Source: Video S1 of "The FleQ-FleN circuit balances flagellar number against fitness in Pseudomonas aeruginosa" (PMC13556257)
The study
The authors change flagellar number in P. aeruginosa PA14 through FleQ, the master activator of flagellar genes, and FleN, which restrains it. They compare how wild-type cells, fleN deletion mutants and fleN deletion mutants carrying second mutations in fleQ (son strains) swim and grow.

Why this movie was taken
To view flagella directly on a swimming cell, alongside tracking of cell positions. The caption describes a multiflagellated cell with flagella at both poles. The strain is not stated; the related figure panels show son2 (fleN deletion with FleQ R340H), so son2 is likely but unsure. In those panels the cell body is red (constitutive fluorescence) and the flagella green (Alexa Fluor maleimide on cysteine-modified flagellin); overlap looks yellow. Both colours were recorded simultaneously by epifluorescence, in liquid in 10-µm-tall microchannels. Single panel, 44 frames. Frame interval not stated, no printed clock. White scale bar, unlabelled; probably 10 µm, as in the related panels.

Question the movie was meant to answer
How are the flagella arranged around the cell body as it swims, and how does the cell's movement relate to them?

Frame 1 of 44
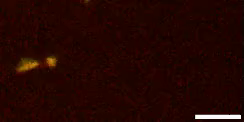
Pseudomonas aeruginosa normally swims with one helical flagellum at one pole, turned by an ion-driven rotary motor that pushes or pulls the cell depending on its direction of rotation. FleQ switches on the flagellar genes and FleN holds FleQ back, which keeps the number at one. Without FleN, cells make too many flagella; son mutations in fleQ probably lower that excess, and this cell is likely son2. Flagella at both poles pose a mechanical problem: if both tufts push outward they oppose each other, so net swimming needs one to push while the other pulls, wraps back around the body or contributes less thrust. In bipolar Helicobacter suis, fast runs have the leading bundle wrapped and the trailing one extended (PMC6158295). The movie asks which arrangement accompanies movement here.

At this moment the cell shows two separate flagellin-rich regions, a long, tapering one and a shorter, compact one, joined by a faint stretch of body-marker signal. If the bar is 10 µm, the whole assembly spans about 9 µm and the stretch about 1.5 µm, so the simplest reading is a cell body between two unequal polar tufts. Both labels overlap within the tufts, so bleed-through or blur could hide the true body ends, and the body is probably longer than the visible stretch. Individual filaments are not resolved, and a single frame cannot reveal swimming direction or which tuft leads.

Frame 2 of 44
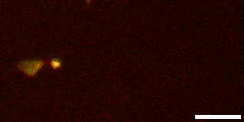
The cell advances about 1 µm with its compact tuft in front and its large tuft trailing, if the bar is 10 µm. Both tufts shift together: the base of the trailing tuft stays about 4 µm behind the leading tip, which supports a rigid body linking two poles. At this scale viscosity stops coasting almost instantly, so a swimming cell needs continuous motor torque. A faint object at the field edge also shifts slightly the same way, but by only about a quarter as much, so flow or drift could contribute no more than a small part.

The trailing flagella change from a slanted taper to a broader, dimmer triangle reaching to one side of the body axis, while the leading flagellin signal becomes rounder and brighter. The rear filaments are probably rotating as a loose or splayed bundle, caught at another phase. The front ones may be folded back around their pole, limiting opposing thrust, but foreshortening or a focus change could look the same. Two frames cannot establish rotation direction or wrapping.

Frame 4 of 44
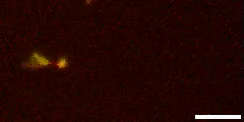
The cell keeps swimming with its compact tuft in front, gaining about 1.4 µm if the bar is 10 µm. The object at the field edge moves only a small fraction of that, which weakens the drift explanation and favours motor-driven propulsion, though the object could be stuck.

The trailing flagella hold their side projection through frame 3, then appear on the opposite side of the body axis in frame 4, as a fan narrowing toward the pole with a fainter arm straight behind. This supports a loose bundle, or several partly separate filaments, sweeping around the axis. Spinning motors also make the body counter-rotate, so body roll may carry the splayed flagella around. Too few phases are sampled to give a rotation direction or rate.

The leading tuft loses its round form at the same time, becoming oblique and dimmer, so its earlier compactness was probably partly a viewing angle or rotation phase. Front wrapping remains unproven.

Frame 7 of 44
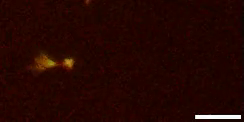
The cell nearly pauses and then swims on, and its rear flagella change form with it. If the bar is 10 µm, it advances only about 0.3 µm by frame 5 and 0.1 µm by frame 6, then about 1 µm by frame 7, compact tuft still leading. During the slow phase the trailing flagella resolve into two arms, one thick and one thin, that diverge from near the rear pole and hold similar angles for two frames. When the cell moves off again, they become a filled cone.

This probably means the rear motors, and the counter-rotating body, slowed or stopped, so that rapid rotation no longer blurred the filaments into a fan. The earlier fan shapes are therefore better read partly as rotational blur, and the rear tuft contains at least two separate flagella or bundles. P. aeruginosa is known to pause and reverse; no reversal appears here. A motor stop, or a brief balance between opposing tufts, could explain the pause, but the static arms favour the former. The front tuft changes less and stays unresolved.

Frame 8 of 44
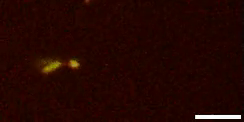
The cell keeps swimming with its compact tuft in front, gaining about 1.1 µm if the bar is 10 µm, similar to the previous step, so the motors are still supplying steady net thrust after the near-pause. Its rear flagella now gather mainly into one thick arm, slanting about 5 µm from the rear pole to one side of the body axis, with a faint haze on the other side. Most rear filaments are therefore probably bundled at this instant, and the haze could be a second, out-of-focus arm or rotational blur.

This qualifies my last note: a distinct arm can appear during swimming, so arm shape alone does not show stopped motors; the angles held over two frames were the better evidence. An off-axis bundle would trace a cone as it and the body rotate.

The front tuft stays compact. Body-marker signal beyond what bleeds through from flagellin lies between the tufts and reaches the rear side of the front tuft, so the body probably ends near or under it. Flagella held short or folded at the front pole would fit, but the overlap does not show folding.

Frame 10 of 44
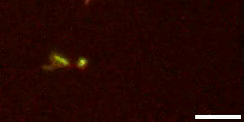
The cell keeps swimming, but it slows briefly as its rear flagella swing to the other side of the body axis. If the bar is 10 µm, it gains about 1.1 µm in frame 9, when the single thick arm becomes a filled fan, then only about 0.7 µm in frame 10, when a thick arm stands on the opposite side with a thinner, fainter one diverging from it. This fits a main bundle and a smaller one circling the axis as the motors and body rotate; sampling is too sparse to tell a half turn from several.

The thick-and-thin pair seen during the near-pause has thus returned with a dip in pace and no stop. Sharper arms may mark slower rotation, but they do not show that the motors had stopped.

The front flagella form a wedge and then a rounded spot, under half the rear arms' length. They are probably short, coiled or folded around the front pole; little flagellin signal over mid-body argues against wrapping along the whole body.

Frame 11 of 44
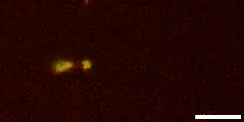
The cell speeds up again with its compact tuft in front, gaining about 1 µm if the bar is 10 µm, so the slower step before it was brief. Over the same step its rear flagella lose the thick-and-thin pair and become one filled cone, 4 to 5 µm long, widening away from the pole. The two bundles have probably been swept around the axis into overlapping positions, or blurred by faster rotation. The tuft also looks shorter because the thin arm is no longer distinct; that arm may be pointing in depth or be lost in the fan, and need not have shortened.

The front flagella, which sat to one side of the body-marker signal in frame 10, now line up with it. This fits a front tuft carried around the axis by body roll or its own motors, or a small body wobble. The tuft stays short and close to its pole, with the mid-body still almost free of flagellin signal, so its direction of thrust remains unknown.

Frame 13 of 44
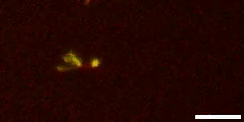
The cell keeps swimming with its compact tuft in front, but its rear flagella go from a blurred fan to distinct arms. If the bar is 10 µm, it gains about 1 µm by frame 12 and 0.8 µm by frame 13, so thrust drops slightly at most. In frame 13 a thick arm leaves the rear pole at a steep angle and forks or hooks at its end, while a thin arm trails nearly straight back for about 5 µm. The rear tuft therefore holds at least two flagella or bundles, and the thick arm may contain several helical filaments that separate toward their tips; one curved filament could give the same hook.

The front tuft becomes tighter and sharper at the same time. Slower motor rotation or body roll could sharpen both tufts, as could a move into focus. Even sharpened, the front flagella stay at their pole, and body-marker signal dominates mid-body, again arguing against wrapping along the whole body.

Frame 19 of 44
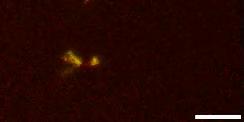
The cell stops swimming here, probably because its flagellar motors have stopped or slowed sharply. If the bar is 10 µm, it advances about 0.4 µm by frame 14, holds nearly still through frame 17, then slips back about 0.4 µm by frame 18, leaving no net gain. The object at the field edge does not move back during the slip, so drift is a poor explanation; a brief backward push from either tuft is possible, but one step is too little to call a reversal. Wild-type P. aeruginosa also pauses with speed falling close to zero (PMC4817248).

During the halt, the rear flagella separate into a thick steep arm, a shorter middle arm and a faint arm across the body axis, all keeping similar angles from frames 14 to 17. This raises my earlier minimum of two to at least three filaments or bundles. Two actively spinning tufts in balance should keep changing shape, so the held arms favour stopped motors.

By frame 18 the upper two arms merge and the front tuft becomes a sideways-pointing wedge. Both poles changing together suggests body roll, whether by slow motor rotation or thermal motion.

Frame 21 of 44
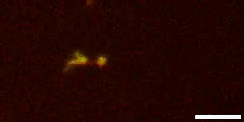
The cell starts swimming again with its compact tuft in front, which suggests that enough of its motors have restarted to give net thrust. If the bar is 10 µm, it gains about 0.4 µm by frame 20, then about 1.1 µm by frame 21, close to its pace before the halt. The object at the field edge changes shape as well as position, so its apparent shift of about 0.6 µm is weak evidence for drift, and the cell outpaces it.

The rear flagella largely keep their thick steep arm and faint opposite arm during the slow step. As speed recovers, they become a filled wedge at the pole with a brighter arm trailing back across the axis. Renewed motor rotation and body roll would sweep the arms together and blur them, repeating the sequence after the first near-pause and supporting a stop-and-restart cycle. The front tuft becomes rounder but stays at its pole: the cell resumes without visibly wrapping its whole body or switching its leading end.

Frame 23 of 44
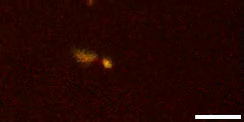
The cell keeps swimming with its compact tuft in front, but its body axis swings by about 20° as its rear flagella gather into a narrower bundle. If the bar is 10 µm, the front tuft gains about 0.7 µm in each step, while the object at the field edge only jitters back and forth, so motor thrust explains this better than drift.

The wedge and trailing arm merge by frame 22 into one elongated tuft. By frame 23 this tuft is dimmer and more diffuse, but nearly in line with the tilted body. Renewed rotation has probably drawn the filaments together, while uneven thrust from two off-axis tufts could turn the cell. A wobble of the body around its path would look the same, and only a lasting change of heading would distinguish them.

The gap between the tufts, measured along the tilted body, stays near 1.5 µm, as before. There is therefore no sign yet that the body tilts strongly in depth or that rear flagella have moved over it; the dimmer rear tuft is more likely rotational blur or a slight loss of focus.

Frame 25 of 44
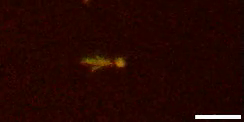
The cell swims faster with its compact tuft still leading, while most of its rear flagella line up behind the body. If the bar is 10 µm, the front tuft gains about 1.3 µm by frame 24 and 1.5 µm by frame 25, twice its recent steps; the whole fluorescent cell gains less, about 1.1 and 1.4 µm against 0.9 before, so the burst is modest. The object at the field edge moves backward, so drift with it cannot explain the gain.

The body's tilt disappears as its path stays nearly straight, so frame 23 showed a wobble and not a lasting turn. In frame 24 the rear tuft slants across the path; by frame 25 its main bundle lies along it, with a short branch splayed to one side. Better alignment probably directs more thrust forward, though faster motors could do the same.

The mid-body gap now shrinks to about 0.5 µm, and the front edge of the rear tuft comes to lie about 3 µm behind the leading tip, where it had stayed close to 4 µm through most of the swimming so far. A rigid body does not shorten, so rear flagella probably now lie alongside its rear part. Tilt in depth fits less well, because the assembly stays almost 10 µm long, but label blur remains possible and wrapping is unproven.

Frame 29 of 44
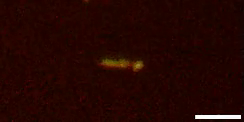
The cell keeps swimming with its compact tuft in front, its rear flagella now held in one narrow, lengthwise bundle about 6.5 µm long if the bar is 10 µm. The splayed branch is gone by frame 26 and does not return, so this tighter form lasts longer than the earlier fans. Filaments turning the same way can be drawn together by the flow they create, which probably happened here, though the branch may only be hidden behind the bundle.

The front tuft gains about 1 µm per frame, less than during the burst and similar to its pace with splayed arms, while the edge object only jitters. Alignment alone therefore does not explain the burst, as I suggested; motor speed or opposing front thrust probably matters too.

The bundle's front edge stays only 2.5 to 3 µm behind the leading tip, about 1 µm further forward than during the earlier swimming. Some rear flagellin therefore probably lies beside the rear part of the body for several frames. Body-marker signal along the rest of the bundle, far longer than the mid-body gap, is probably bleed-through from flagellin, so helical wrapping remains unproven. The front flagella shift sideways by about half a micrometre relative to the bundle, consistent with slight body wobble.

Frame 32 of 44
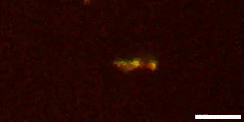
The cell keeps a steady pace, about 1 µm per frame if the bar is 10 µm, with its compact tuft in front and the edge object still, so its motors hold net thrust while flagella at both poles rearrange. The tight rear bundle loosens into an uneven tuft that bulges to one side by frame 32. A bright knot stays about 4.5 µm behind the leading tip, close to where the rear pole should lie, and probably marks where the rear filaments converge.

The clearest change is at mid-body, where flagellin signal fills the gap in frame 30. In frame 31 a faint curved strand runs beside the body, looping out near the front tuft and back toward the rear pole, and by frame 32 the gap is again mostly body marker. This is the best hint so far of a flagellum lying alongside the body. It could be a front filament swept back, which would reduce opposing thrust or even add forward thrust, or a rear filament looped forward, since rear flagellin already reached over the rear of the body. It lasts about two frames, and body roll could mimic it, so it does not show stable wrapping. The pace changes little through this rearrangement.

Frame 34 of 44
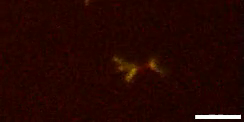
The cell stops advancing and its flagella open out at both poles, so its motors have probably slowed, stopped or begun switching direction. If the bar is 10 µm, the front pole stays within about 0.5 µm of its frame 32 position while the edge object stays still. The rear pole shifts back slightly and the body swings by 15 to 25°, too little to call a reversal.

The rear tuft spreads into a fan in frame 33 and separates into at least three arms by frame 34, as in the earlier long halt. At the front, a faint haze ahead of the pole becomes a thin arm reaching outward and sideways for about 3 µm. This is the clearest sign yet that a front flagellum can extend away from the body, so the compact front tuft was probably partly folded or rotating filaments, not only short ones. An outward-pushing front flagellum could also oppose the rear and help stall the cell. Rear flagellin has withdrawn from the mid-body: body marker now dominates a stretch of about 2.5 µm between the tufts, longer than at any earlier time, with no visible wrapping.

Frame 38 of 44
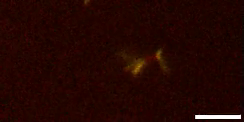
The stalled cell turns about its rear pole, then starts creeping forward, suggesting that uneven thrust from its open tufts steers it. If the bar is 10 µm, the front pole swings about 1.5 µm sideways and the body tilts another 25° in the single step to frame 36, while the rear pole and edge object barely move. By frame 38 most of that swing is undone, and both poles have moved 1.3 to 1.7 µm, front tuft still leading.

The front flagella now show two arms: a short one, and a longer one reaching over 4 µm to the other side, nearly at right angles to the body. This corrects my earlier view of the front filaments as less than half the rear arms' length. During the swing the long front arm and the thick rear arm keep almost the same direction while the body turns between them, so the flagella bend at their bases and are not simply carried round.

The front pole swings away from the long arm, as it would if that flagellum pushed. Thermal rotation is unlikely to be the main cause: at the 0.038 rad²/s measured in pausing wild-type cells (PMC4817248), 25° would take about 2.5 s, far too long for one frame in a cell that swims about 1 µm per frame. There is no wrapping here, and movement resumes with the front flagella extended.

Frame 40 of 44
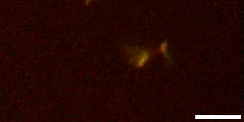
The cell regains a swimming pace but travels obliquely to its body axis, probably because the flagella at both poles are pushing off-axis. If the bar is 10 µm, both poles move about 2 µm in two frames, about 40° from the body axis, while the body's tilt barely changes and the edge object shifts only slightly.

The path runs nearly opposite to the thick rear arm, as expected if that bundle pushes along its own length. Such a push on the rear pole alone would also turn the body. The long front arm lies on the same side, so its push could balance the turning and leave mostly sideways translation.

The rear arms merge into a filled wedge, as in earlier restarts, so more rear motors are probably spinning than I suggested. The long front arm blurs and dims but still extends away from the body, with no sign of wrapping; rotation or a focus change could explain its fading.

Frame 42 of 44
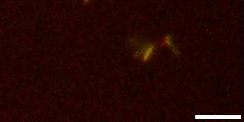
The cell keeps translating obliquely to its body axis, but more slowly at the end, which still fits a rear push steering it sideways as well as forward. If the bar is 10 µm, both poles move about 1.7 µm in two frames, roughly 1 µm and then 0.7 µm, with the body's tilt changing by less than 10° and the edge object slipping slightly the other way, so drift is an unlikely cause.

The rear wedge separates into a sharp thick arm, a shorter middle arm and a faint arm across the body axis. Sharpening as the pace falls suggests slower rotation, though a new phase or better focus could add to it. The thick arm has kept nearly the same direction since frame 38, and the path runs within about 10° of opposite to it. It is therefore probably a bundle spinning about its own axis, with little body roll carrying it round. In bipolar H. suis, some cells with both bundles extended likewise move without visible body rotation (PMC6158295).

The long front flagellum also sharpens, about 4 µm long and angled slightly more forward, so its fading in frame 40 was blur or defocus. With body marker dominating behind the front tuft, the cell clearly swims here without wrapping, while its front flagellum's direction of thrust stays unknown.

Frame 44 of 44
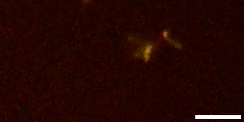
The cell stops swimming and pivots about its rear pole, probably because its rear motors have lost thrust while the long front flagellum still pushes weakly. If the bar is 10 µm, the front pole swings about 1.5 µm sideways over two frames and the body tilts by another 20°, while the rear pole and the edge object barely move. The front pole again moves away from the long front arm, as in the earlier stall. That fits my suggestion that this flagellum's push had balanced the rear tuft's turning effect; the turn is too fast for thermal rotation alone unless the frames are more than a second apart.

The thick rear arm and long front arm turn in the same sense as the body but only about half as far, so they are partly dragged along and partly bent at their bases. They stay sharp and separate, which favours slow or stopped rear motors without proving it. Body marker now fills about 3 µm between the tufts, without visible wrapping. Throughout the movie the same pole leads whenever the cell swims, and no sustained reversal appears.

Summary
P. aeruginosa normally builds one polar flagellum because FleN restrains FleQ; this cell, probably son2, carries flagella at both poles. Rotary motors turn these helical filaments, and net motion depends on how thrust from the two poles combines. Times are frame numbers, since the interval is unknown, and distances assume a 10 µm bar.

The cell swims with its compact tuft leading in frames 1–4, nearly pauses in 5–6, and swims on to 13, its rear arms sweeping around the body axis. It halts in 14–19, with arms held for several frames, and restarts in 20–21. The rear flagella gather into a narrower bundle in 22–29, with a modest burst of speed in 24–25, then loosen. In 33–36 the cell stalls, its flagella open at both poles, and it turns. It creeps forward from 37 and swims obliquely to 42, slowing at the end, then stops and pivots in 43–44. The front pole ends roughly 25 µm from its start.

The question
The movie answers partly. The arrangement is clear: flagella sit at both poles of a body about 3 to 4 µm long, with at least three rear filaments or bundles (frames 14–17, 34, 42) and two front arms, one about 4 µm long (35–38, 42–44). The same pole leads whenever the cell swims.

The link to movement is less certain. Rear arms tend to look sharper when the cell is slower: they hold still in the long halt, sharpen as the pace dips (10, 42), and blur or merge on restarting (20–21, 39–40). The association is moderate and single arms also appear at full pace (8). Swimming occurs with splayed, bundled and outstretched flagella, so no single arrangement is required. In 25–32 the rear tuft reaches about 1 µm further forward, probably beside the rear of the body. Rotation direction and front thrust are unresolved, and wrapping is unproven.

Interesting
1. The cell stops and restarts without swapping its leading end (frames 5–7, 14–21, 33–38). Wild-type cells also pause and usually continue in the same direction (PMC4817248). Its motors may pause, or opposing tufts may briefly balance. I am confident of the stops but only moderately of stopped motors. High-speed filament imaging, with and without chemotaxis signalling, could distinguish these.

2. The front flagella are compact for most of the movie, then extend an arm of 3 to 4 µm (34–44). They may have been folded, coiled or blurred by rotation; a faint strand beside the body in frame 31 hints at folding, though it could belong to a rear flagellum. I am confident of the extension, unsure of the cause. In bipolar H. suis, cells with both bundles extended swim more slowly and turn more than cells with the leading bundle wrapped (PMC6158295), which resembles the oblique, turning last phase here. Fast three-dimensional imaging at both poles would show filament shape and handedness.

3. The front pole swings away from its long arm in both late stalls (34–36, 42–44), and the cell translates obliquely between them, nearly opposite to its thick rear arm. Bipolar flagella may steer by off-axis thrust. The swings are probably too fast for thermal rotation, and the arms turn less than the body, so the flagella bend at their bases. Confidence is moderate, with only two swings. Comparing many cells with de-energised ones would measure thermal rotation, and a hydrodynamic model could test the predicted turning.

